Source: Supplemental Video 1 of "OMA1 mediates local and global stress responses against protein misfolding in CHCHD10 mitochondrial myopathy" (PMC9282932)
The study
The authors study a C10 variant, G58R, found in a family with muscle and heart disease, using patient tissue, knock-in mice and cultured human cells. C10 sits in the mitochondrial intermembrane space. Another disease variant, S59L, is used for comparison.

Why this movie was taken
To follow membrane potential in individual mitochondria of live HEK293 cells with doxycycline (DOX)-inducible (Tet-On) C10. The supplement lists untreated cells and DOX-treated cells overexpressing C10 WT or mutant. Title cards name the condition; the opening card reads Tet-On C10 G58R, DOX-treated (partly cut off). The condition in the last frame is not labelled. Confocal time series: green is most likely mito-mEmerald, marking mitochondria; red is most likely a potential-sensitive dye (probably TMRE, not stated for this movie); overlap looks yellow. The related analysis followed mitochondria for 85 s; no clock is visible in the frames seen and the frame interval is not given. Scale bar 10 µm.

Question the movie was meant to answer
How does the membrane potential of individual mitochondria behave over time in each condition?

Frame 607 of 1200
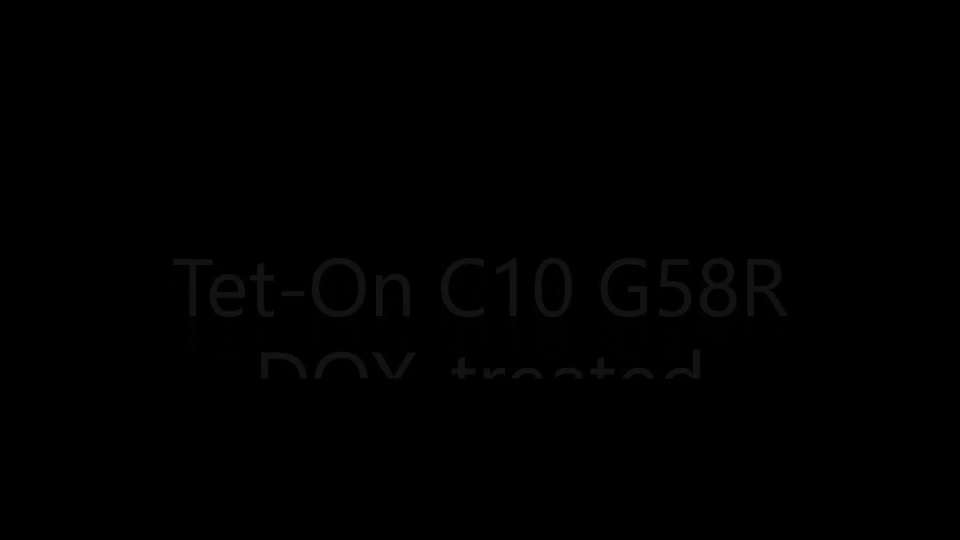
The system is the mitochondrial network of living HEK293 cells that carry a doxycycline-switched C10 gene. Respiratory chain complexes pump protons out of the matrix, so the inner membrane holds a voltage, negative inside, that drives ATP synthase, protein import and calcium uptake. C10 is a small protein of the intermembrane space, where it faces that membrane; work elsewhere links it to cristae organisation, and G58R replaces a small glycine with a bulky, positively charged arginine, which could alter how the protein folds, assembles or meets membranes. Mito-mEmerald most likely marks each mitochondrion whatever its voltage, while the probable TMRE, a permeant cation, accumulates only as far as the potential draws it in. A mitochondrion that loses dye but keeps mEmerald has depolarised; one that regains dye has recovered.

Two control conditions have already played. In the Tet-On C10 G58R line left untreated (frames 151–299), almost every mitochondrion keeps its dye; one body in the cell at the edge of the field turns dye-poor midway. In doxycycline-treated cells expressing wild-type C10 (frames 451–599), mitochondria are often longer tubules and also keep their dye. Whole cells differ in dye-to-mEmerald balance, probably through uneven mEmerald expression. Each clip holds 30 images, so one image is roughly 3 s if a clip spans the 85 s of the analysis. Both signals fade slightly, dye by 7–12%, as bleaching or focal drift would do.

The card now names Tet-On C10 G58R, DOX-treated. The cells to come should be overexpressing the mutant, and the two earlier fields give the stable baseline against which to read them.

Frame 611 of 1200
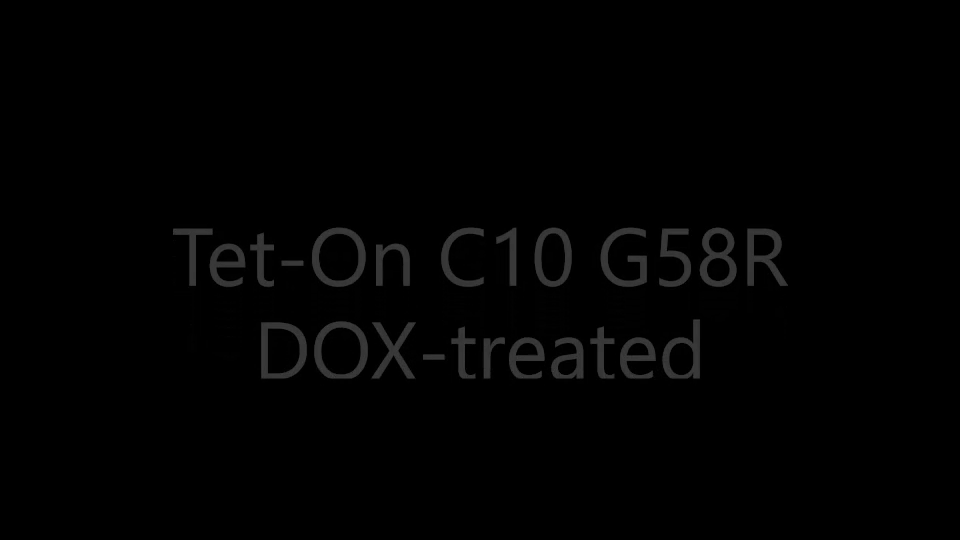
No mitochondria are in view yet, so this interval says nothing about membrane potential; the card, now fully legible, confirms that the cells to come were given doxycycline to switch on C10 G58R.

In a Tet-On cell, doxycycline binds the transactivator, which then drives the transgene. New C10 must be translated, imported into the intermembrane space and probably folded there by the Mia40 disulfide relay, as known for this CHCH-domain family. That takes hours, far longer than the roughly 85 s over which mitochondria were followed, so the recording should sample organelles already loaded with mutant protein rather than the onset of its expression. Any rise or fall of the potential dye within single mitochondria would therefore reflect fast changes in proton pumping, leak or ion flux across the inner membrane, not changing C10 levels.

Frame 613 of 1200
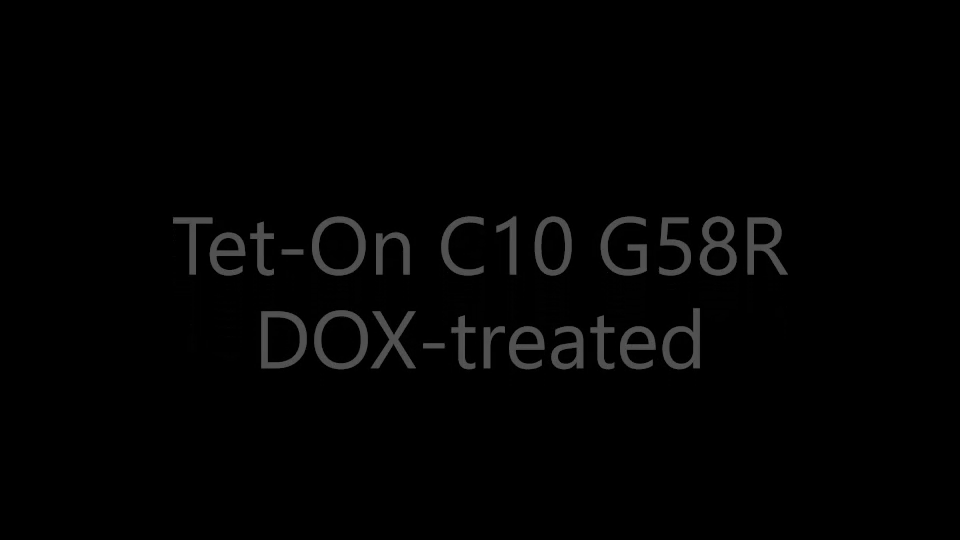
The mitochondria of the G58R cells are still out of view: only the condition card brightens over this interval, which is editing rather than biology. It carries no evidence about membrane potential, network shape or the effect of the mutant, and the expectations set out earlier stand untested.

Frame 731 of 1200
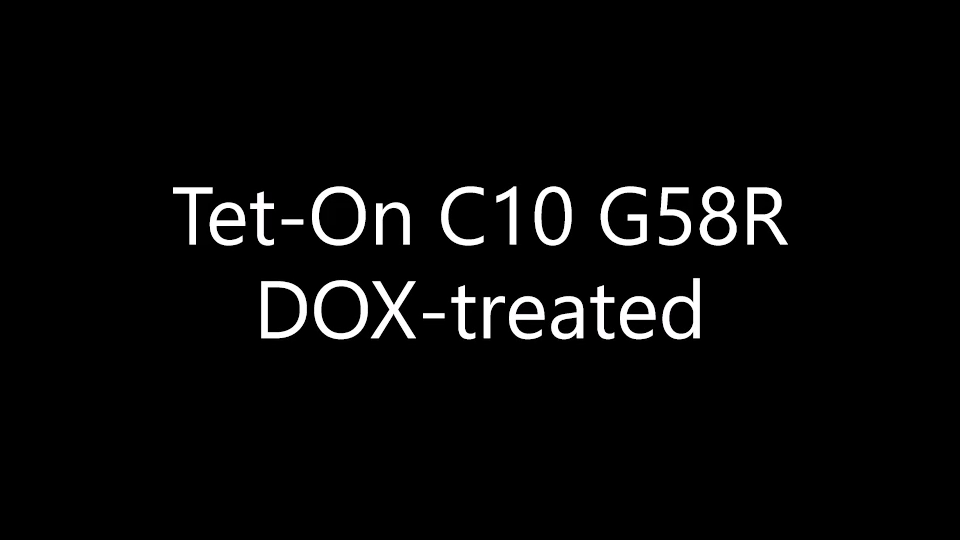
The mitochondria of the G58R cells remain unseen: the frames hold only the fully lit condition card, so nothing was observed about their membrane potential or shape. The elapsed frames are title time and should not be counted as part of the time over which the organelles were followed.

When the cells appear, the first useful evidence will be whether the probable TMRE differs between neighbouring mitochondria in one cell. They share the same cytosol and much the same dye supply, so a lone mitochondrion that keeps mEmerald but lacks dye would point to a local fault, such as a leak or weak proton pumping in that organelle. A dim signal throughout the cell would be harder to read, since poor dye loading or a lowered plasma membrane potential could also produce it.

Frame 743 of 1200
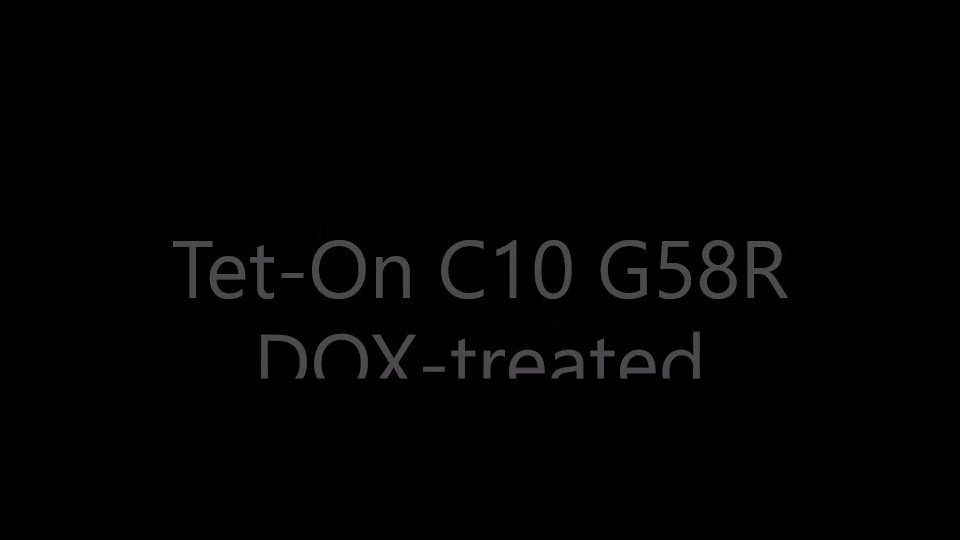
The mitochondria of the G58R cells are still not in view: the condition card only fades and slides away, so its falling brightness is an editing transition and not a loss of mitochondrial signal. The interval adds nothing on membrane potential or network shape.

If live cells follow, the speed and reversibility of any dye loss in single mitochondria will matter most. From work on other cells, a brief opening of a pore or a burst of ion or proton leak can collapse the potential within seconds, and respiration can rebuild it once the leak closes, whereas an organelle with failed proton pumping or a lasting leak stays low. A slow dimming shared by all mitochondria would more likely be photobleaching or a cell-wide drop in potential. Which of these the mutant produces, if any, is still open.

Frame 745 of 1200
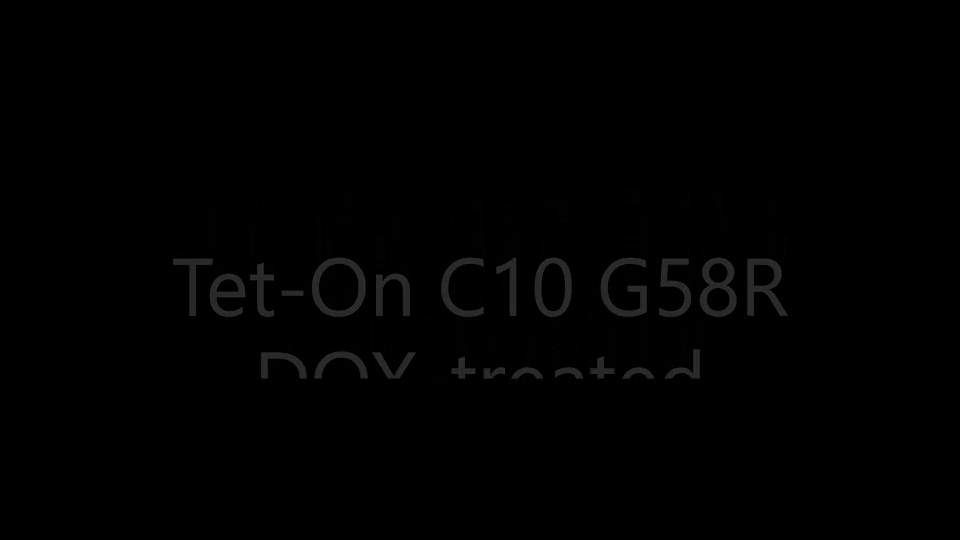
The mitochondria of the G58R cells are still not visible: the condition card has nearly finished fading, and no mEmerald or potential-dye signal has appeared, even in the brightened view. The darkness is an editing transition, so it says nothing about depolarisation, network shape or the effect of the mutant, and the earlier expectations stay untested.

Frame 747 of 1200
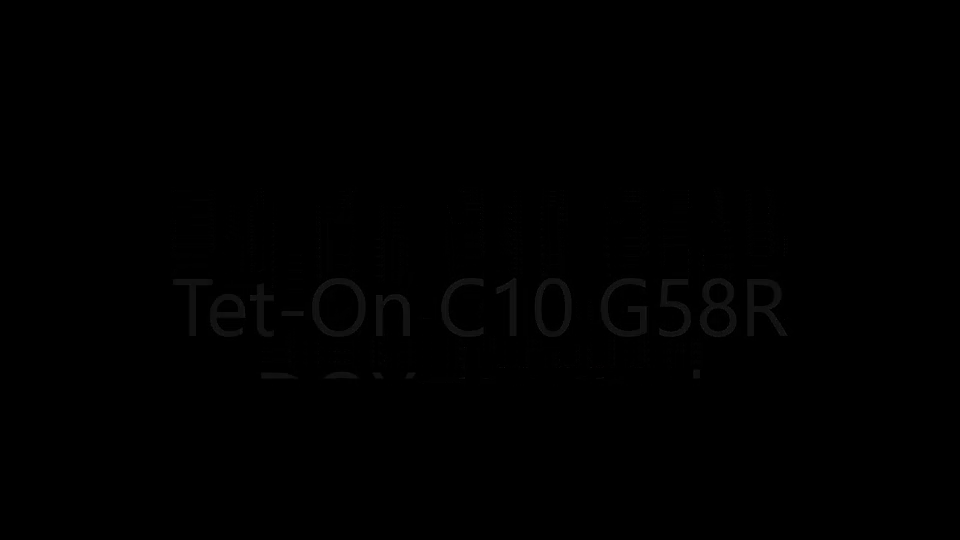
The mitochondria of the G58R cells are still out of view: the condition card fades almost to black, and even strong brightening brings up only its lettering and faint compression traces, with no mEmerald or potential-dye signal that could be assigned to an organelle. The interval therefore adds nothing on membrane potential, network shape or the effect of the mutant. The first frame that shows cells will give the state of mitochondria already exposed to G58R, not their state before the mutant was made, so any dye loss already present at that point could not be timed from this recording.

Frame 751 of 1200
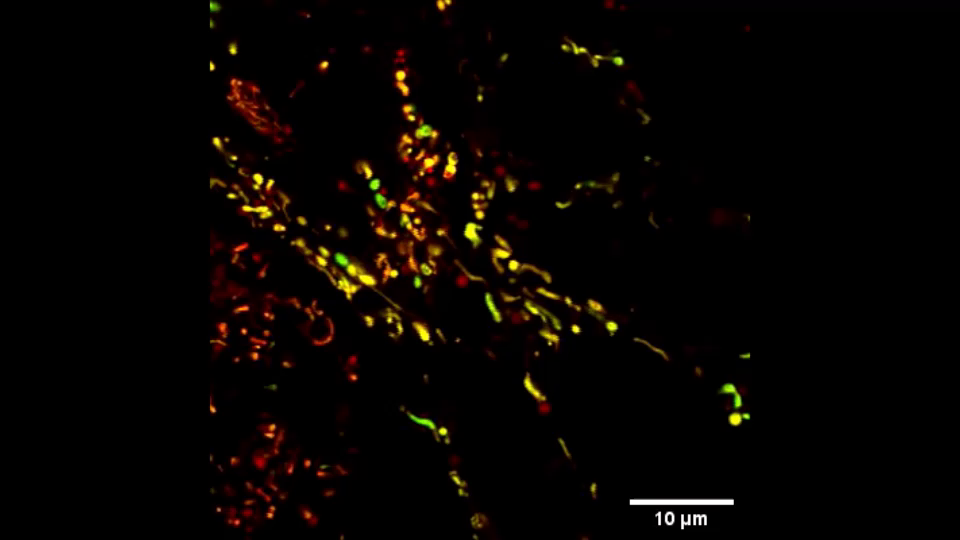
The mitochondria of the G58R cells, now in view, do not share one membrane potential. In the central cell, several rounded or short mitochondria keep mEmerald but hold little of the probable TMRE, while immediate neighbours, some in the same row, hold both. About ten such dye-poor bodies are present at once, against none or one in most views of the untreated and wild-type cells shown earlier. As neighbours in one cell share a cytosol, poor loading is an unlikely cause; a local leak or weak proton pumping is more likely. Sharp differences between touching organelles also suggest that their inner membranes are electrically separate.

Many mitochondria are short, bead-like or swollen, though thin tubules remain, so the network looks largely fragmented. The untreated cells of the same line were also rich in short rods and beads, so shortness alone cannot be credited to the induced mutant; the dye mosaic is what sets this field apart. The cells along one side are dominated by dye, probably because they express little mEmerald rather than because they are more polarised. Round dye spots without mEmerald may be lysosomes. One frame cannot tell lasting depolarisation from a brief dip.

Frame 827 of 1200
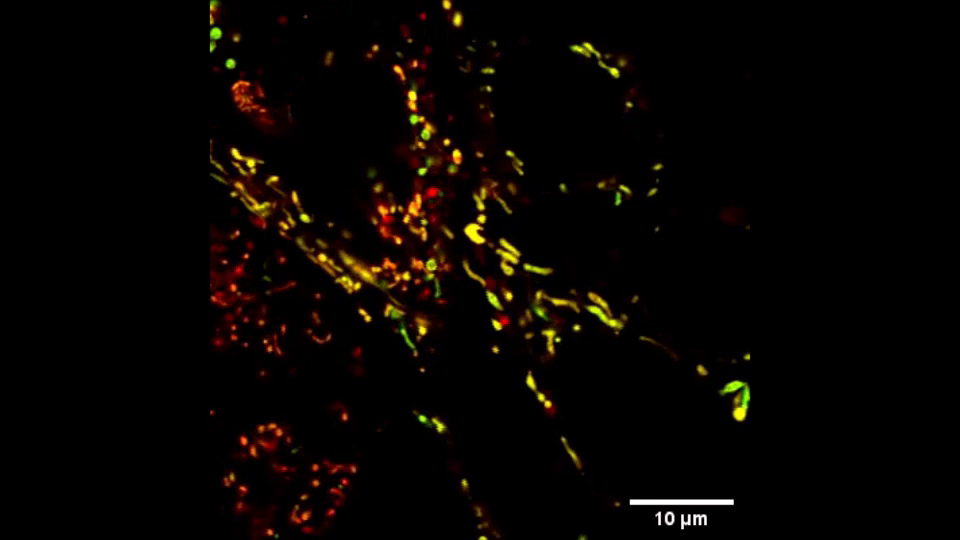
Individual mitochondria in the G58R cells now lose and regain potential independently, so at least part of the earlier mosaic reflected brief dips rather than permanent failure. In the diagonal row, a swollen mitochondrion that was poor in dye early on refills while keeping mEmerald. The large curved mitochondrion near the centre loses dye partly, stays low for about eight images, roughly 20–25 s if the clip spans 85 s, then recovers. Later, a tubule beside the row's lower end empties within a single image step, losing over a third of its dye relative to mEmerald as its neighbours stay loaded.

A dip means that leak outran pumping, and recovery means that the balance tipped back, so an intermittent leak, such as brief pore opening or an ion burst, is more likely than lasting loss of pumping. The dye cannot say what rebuilds the potential: the respiratory chain, or ATP synthase running in reverse on ATP, which glycolytic HEK293 cells could probably supply. The lack of synchrony argues against bleaching or a plasma membrane change, although movement through focus makes small beads hard to follow. The far-side bent mitochondrion remains dye-poor beside a loaded round neighbour, so some deficits last longer. The untreated and wild-type fields showed almost no such swings, so induced G58R is the likely cause of their frequency here.

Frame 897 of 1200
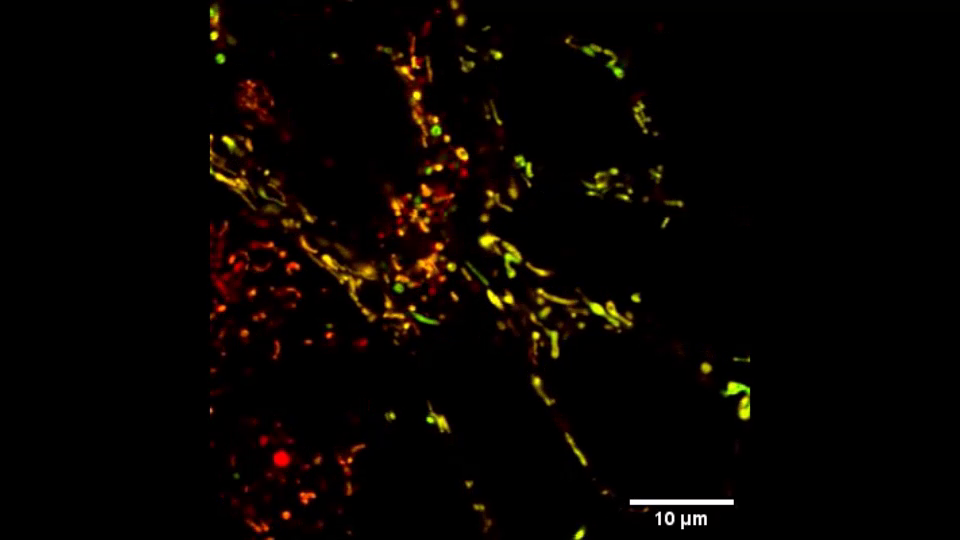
Mitochondria in the G58R cells keep depolarising one at a time, and the dips differ in length. A round mitochondrion on the outer edge of the crowded row loses the probable TMRE in one image step while keeping mEmerald, then mostly refills by the end. The large curved mitochondrion dips a second time and recovers, so one organelle can cycle repeatedly. Between it and the row, a thin rod stays loaded at first, then loses dye along its whole length over a few images and does not recover in this interval, while the swollen rod beyond its end, dye-poor earlier, fills. The dye-poor tubule near the row's lower end refills early, and late on another rod there empties.

Uniform loss along the thin rod suggests one electrically continuous inner membrane, and opposite changes in its neighbour show that the event stops at the organelle's boundary. The rod may have a longer-lasting leak or weaker pumping; these frames cannot separate them. No wave of depolarisation spreads through the cell, so the triggers are probably local, such as pore opening, oxidant bursts or strained cristae. Several row mitochondria now look more tubular, but movement through focus could explain this. Across this whole recording, sharp dye drops are about eight to eleven times as frequent as in the untreated or wild-type fields, which points to the induced mutant, though each condition is one field.

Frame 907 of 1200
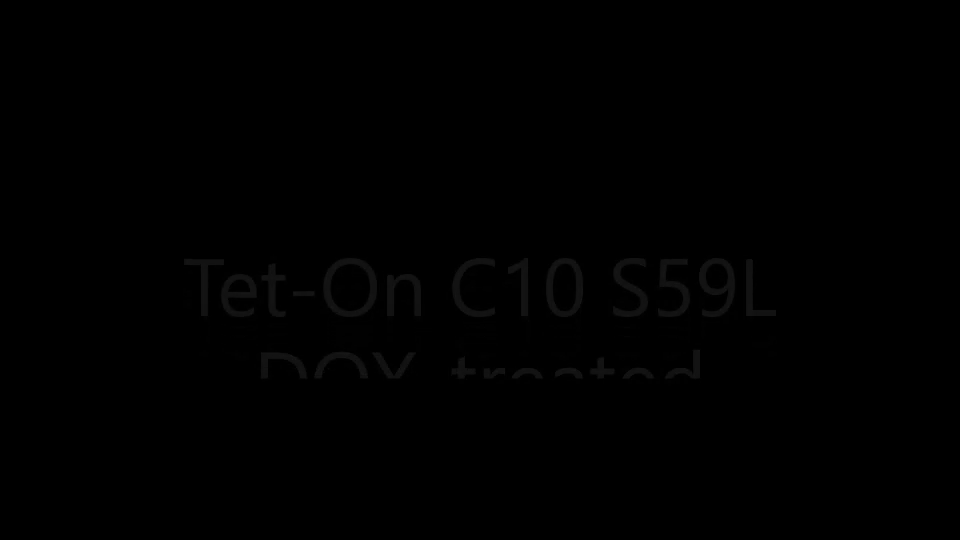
The recording of the G58R mitochondria ends here with some organelles still depolarised: the rod beside the crowded row, a second rod near the row's lower end and a few round mitochondria hold mEmerald but little potential dye in their last view. Whether they would have recovered is unknown, and the darkness that follows is an editing cut, not a collapse of potential.

The system now changes to cells given doxycycline to express C10 S59L, named on the emerging card; none of their mitochondria are visible yet. S59L replaces a polar serine with a greasy leucine right beside residue 58, in a hydrophobic stretch of C10. In earlier mouse and cell work, S59L C10 aggregates, disturbs cristae and can activate the inner-membrane protease OMA1, which cuts the fusion protein OPA1 (PMC12905356). If the two variants disturb the membrane alike, similar single-organelle dips might appear, well above the near-absence of dips in the untreated and wild-type cells shown at the start.

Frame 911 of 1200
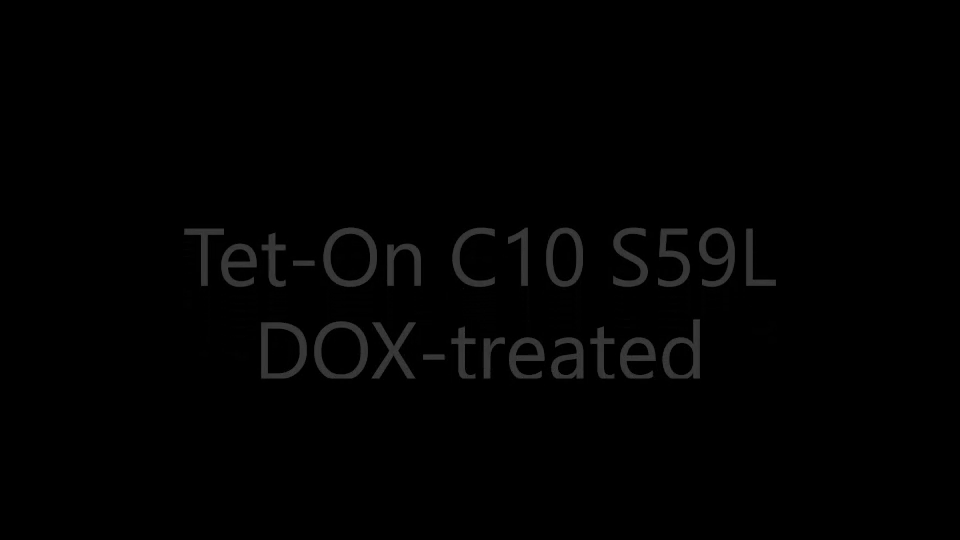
The mitochondria of the S59L cells are not yet in view. Only their condition card brightens, now confirming that these cells also received doxycycline, so the interval says nothing about membrane potential or network shape under this variant.

The shared treatment matters because doxycycline is not neutral for mitochondria. In heart-derived cells at 10–30 µg/mL it lowers mitochondrially encoded protein and respiration and fragments the network (PMC8071362), so it could weaken proton pumping; the dose used here is not given. The doxycycline-treated cells expressing wild-type C10, shown earlier, speak to this: they kept long mitochondria and steady dye. If dose and expression were matched, neither the drug nor extra C10 by itself explains the G58R dips, leaving the mutation as the main difference. That rests on one field per condition.

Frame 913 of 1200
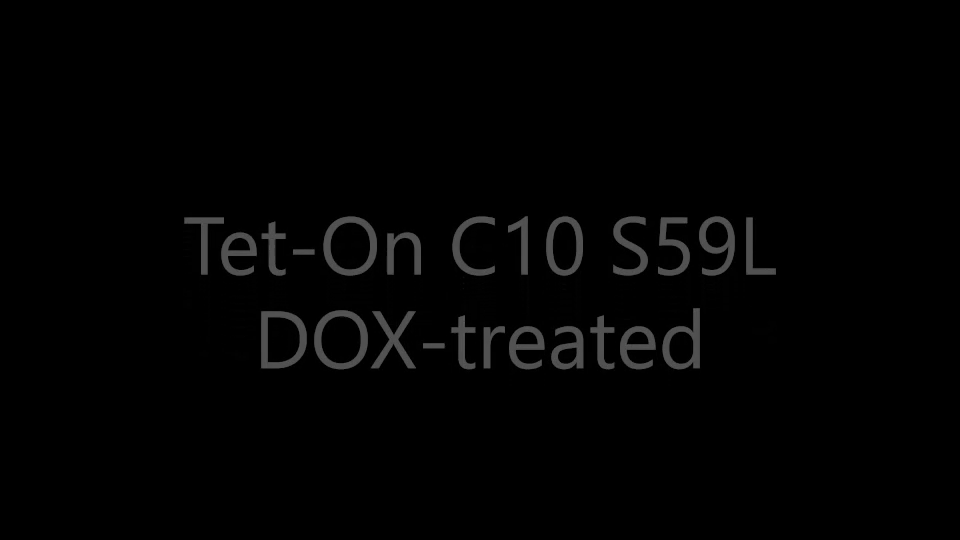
The mitochondria of the S59L cells are still out of view: only their condition card brightens further, so membrane potential and network shape under this variant remain unknown.

When these cells appear, network shape and dips should be read together. In other cells, loss of potential activates OMA1, which cuts OPA1 and blocks inner-membrane fusion, so repeated dips could fragment the network. Fragmentation could in turn make dips easier to see, because a small, separate organelle has no fused partner to share current with and its whole potential can collapse through one local leak. Dips confined to short pieces in the S59L cells would fit that loop, whereas dips along long connected tubules would suggest that the membrane disturbance does not depend on prior fragmentation. Neither pattern has been seen yet for S59L.

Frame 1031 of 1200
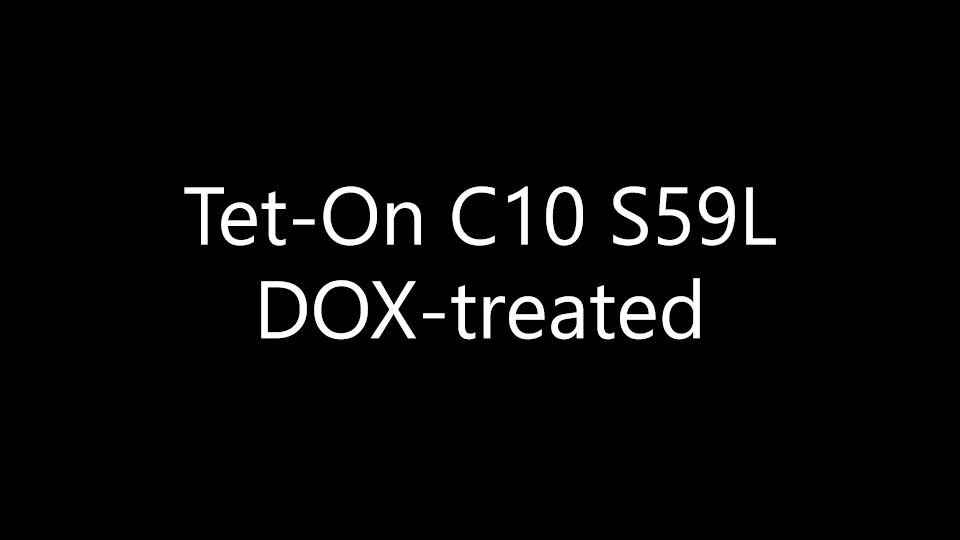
The mitochondria of the S59L cells remain out of view: only the fully lit condition card is shown, so nothing was learned about their membrane potential or shape, and this title time does not belong to the recording.

When they appear, they should contain S59L C10 alongside the cell's own normal C10, unless the line was made to lack it, which the background does not say. Dips in that setting would fit a dominant action, in which the mutant misfolds or enters shared complexes with normal C10 and its partner C2, rather than a simple loss of C10 function. Dominant inheritance of the S59L disease and mouse work elsewhere support such a gain of toxicity (PMC12905356). High expression could also burden intermembrane-space import and folding without any specific mutant effect, but the cells overexpressing wild-type C10 earlier kept their potential steady, which argues against that burden alone if expression was similar; the amount made in each cell is unknown here.

